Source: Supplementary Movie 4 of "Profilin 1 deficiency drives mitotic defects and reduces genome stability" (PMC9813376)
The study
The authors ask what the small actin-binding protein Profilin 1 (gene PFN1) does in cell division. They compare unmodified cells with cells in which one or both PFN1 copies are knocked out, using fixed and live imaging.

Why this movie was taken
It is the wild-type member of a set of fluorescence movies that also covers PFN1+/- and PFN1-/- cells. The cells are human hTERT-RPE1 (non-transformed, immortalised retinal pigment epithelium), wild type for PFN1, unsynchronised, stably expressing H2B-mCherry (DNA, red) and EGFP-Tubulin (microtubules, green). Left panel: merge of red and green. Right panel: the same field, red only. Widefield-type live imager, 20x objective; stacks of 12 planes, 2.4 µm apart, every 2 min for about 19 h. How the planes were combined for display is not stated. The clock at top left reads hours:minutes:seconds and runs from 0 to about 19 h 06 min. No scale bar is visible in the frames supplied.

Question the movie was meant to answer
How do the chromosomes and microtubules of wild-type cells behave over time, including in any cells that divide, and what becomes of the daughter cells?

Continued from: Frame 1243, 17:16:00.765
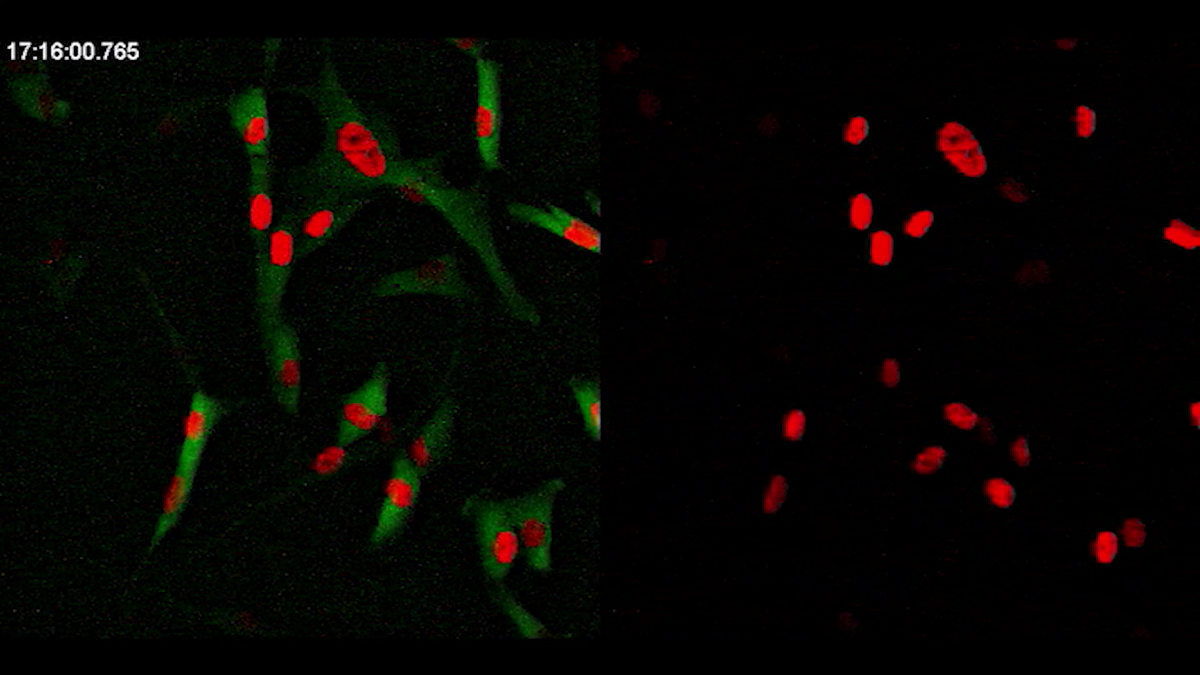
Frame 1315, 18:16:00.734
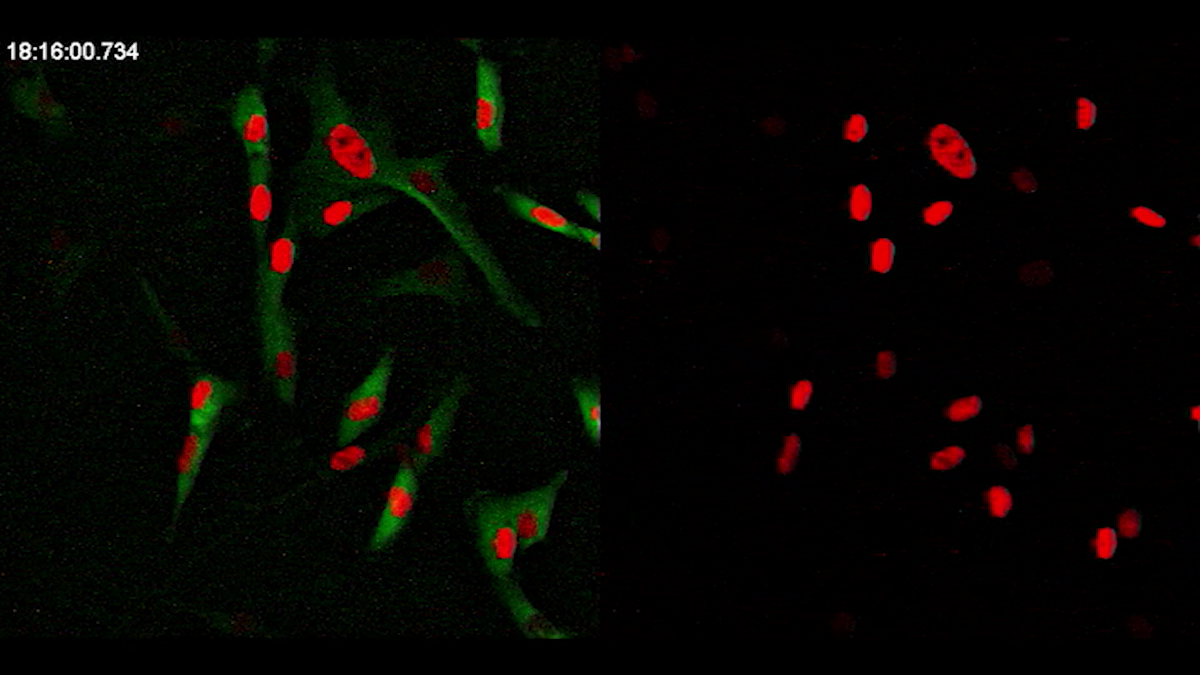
The population is still migrating in interphase: no cell rounds up or forms a plate. At the right edge, a notched chromatin mass resolves into two smooth nuclei by 17:36, and they separate widely as the bright-nucleated cell moves inward. Its tubulin stays spread and elongated throughout, so two neighbours are parting rather than dividing.

The lower-middle nucleus turns back through horizontal to roughly its earlier slant, while the dim nucleus that crossed it moves away and its cell narrows into an upward taper. That reversal supports passive turning by cytoskeletal forces. The slender cell's nucleus settles beneath it, nearly parallel.

In the central chain, the three upper nuclei spread apart. To the right, the long arm narrows and its tubulin gathers into a streak, probably as lateral adhesions release and microtubules bundle. The lower-left pair advances with its rear following. At lower right, the right-hand body draws in its lower lobe by about 17:50, so the cleft below the pair disappears by retraction. The third cell's very dim nucleus rides up inside its process, still joined to the left-hand body.

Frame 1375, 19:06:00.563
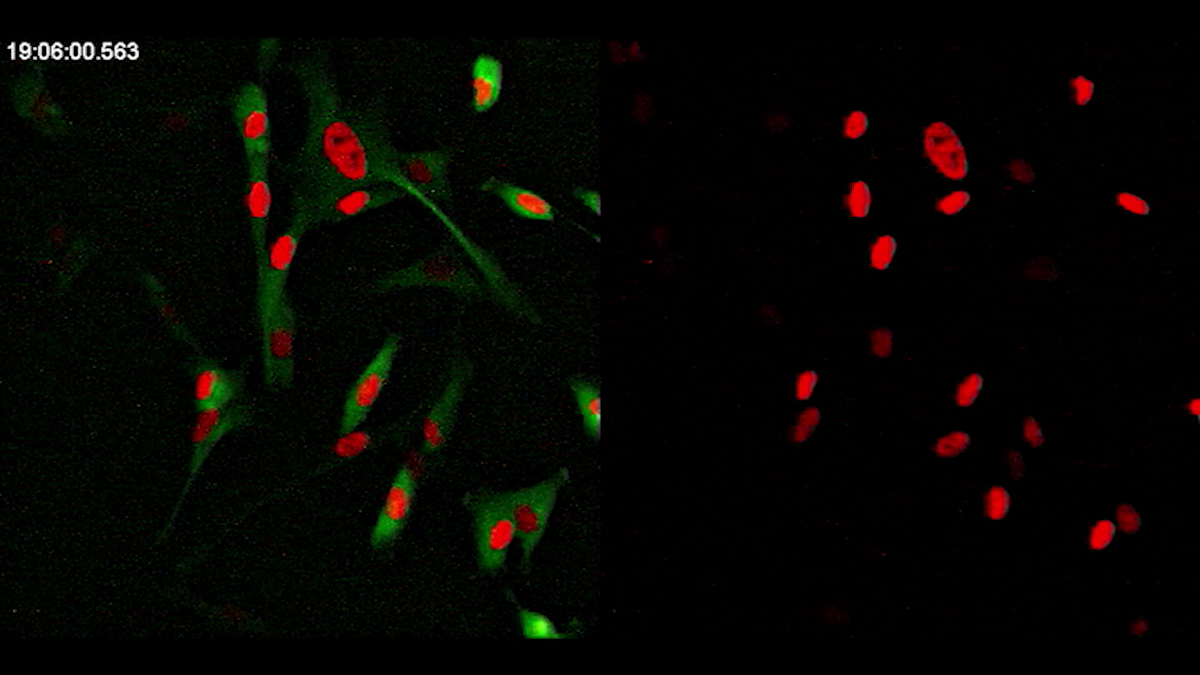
Mitotic entry probably resumes in one cell as the movie ends, and possibly in a second. At lower right, the third, dimly labelled cell withdraws its process from the left-hand body by about 18:32, then becomes compact and very tubulin-rich at the field edge. Its chromatin, almost invisible before, more than doubles in peak brightness by 18:52 to 19:00, as it did in cells that went on to divide, so condensation is likely.

The slender cell at the top right is a daughter of the first division, now 19 hours old, a plausible age for its next mitosis. It shortens from about 18:40 and gathers intense tubulin into a compact body, but its nucleus becomes only slightly smaller and more irregular by 19:06, well short of the shrinkage seen as earlier cells condensed. It may be approaching mitosis, or its retraction may simply be bunching microtubules. Neither outcome is recorded.

Elsewhere interphase continues. The lower-left nuclei come together as the rear one advances ahead of a persistent tail, and the lower-middle nucleus turns upright as its cell elongates. The central chain's lowest nucleus moves upward, and the neighbouring arm narrows further, probably bundling its microtubules.

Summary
Wild-type RPE1 cells migrate and remodel during interphase, interrupted by mostly short, rapid mitoses. On entry, H2B compacts as chromosomes condense, while tubulin gathers from long processes into a spindle and the body rounds. After a metaphase plate, chromatin splits, a furrow forms, and the daughters respread as their chromatin decondenses. Six well-labelled cells divided this way by 05:00. A cell at the upper edge split by 05:12, and three dim cells split at about 05:30, 07:44 and 07:54. One further dim cell, in the upper-left corner, condensed at about 10:15 but split only at 12:28. Where both were seen, condensation to anaphase took about 20 to 35 minutes, close to the 30 to 40 minutes reported for RPE1 mitosis (PMC12550545), except for roughly 2 h 10 min in the corner cell. Respreading usually followed within an hour. Between divisions, cells extended processes, retracted tails and exchanged contacts, and some nuclei turned, crossed or deformed. At 19:06 one cell was probably entering mitosis and another possibly so. Rounding, furrowing and migration imply working actin machinery, probably supported by profilin, but neither actin nor profilin was imaged.

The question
The movie answers this partly. Chromosome behaviour is clear: plates align and separate, with no obvious laggards at this resolution (plate at 00:00, split by 00:02; plate-to-anaphase sequences at 03:00 to 03:18, 03:34 to 03:44, 04:50 to 05:00 and 07:22 to 07:44). Microtubules form compact spindles, then bridges in the narrowed furrow (03:22, 05:10), then spread arrays. Daughters re-form interphase nuclei, elongate and part after very different times: about two hours for the first pair, which later met again and parted again by 16:18; just over four hours for the 01:22 pair (05:45); nearly five for the 03:44 pair (08:30); and seven for the 05:00 pair (12:02). Abscission is unresolved and small chromatin errors could be missed. Both 01:22 daughters can be followed to the end without dividing, as can one daughter of the 00:02 division, which may be nearing mitosis 19 hours after its birth. No daughter was seen to complete a second division. The effect of profilin loss needs the mutant movies.

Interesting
First, ten chromatin splits fall in the first 8 hours but only one, at 12:28, in the last 11. This could be chance, since daughters born early would not be due to divide again for many hours, or density or light stress engaging p53-p21. I am confident of the imbalance but not its cause. Shorter or dimmer illumination, many fields and a CDK2 or p21 reporter would test this.

Second, the corner cell's mitosis was four to six times longer than its neighbours', yet ended in segregation, so a slow mitosis can occur without losing profilin. Slow attachment under the spindle checkpoint is the likeliest cause, but light damage is possible. In RPE1 cells, mitoses of 60 to 150 minutes lengthen the next G1, and longer ones prevent cell-cycle re-entry (PMC12550545). A kinetochore MAD1 reporter, and p21 in its daughters, would test both steps.

Third, an unusually large nucleus with dark holes, probably nucleoli, persists in a broad, spread cell (14:04, 19:06), with about three times the area of most others. It may be polyploid after an earlier failed division, or merely flattened. Its size is clear, its ploidy uncertain. DNA-content measurement, chromosome FISH, centrosome counts and nuclear volume would decide.

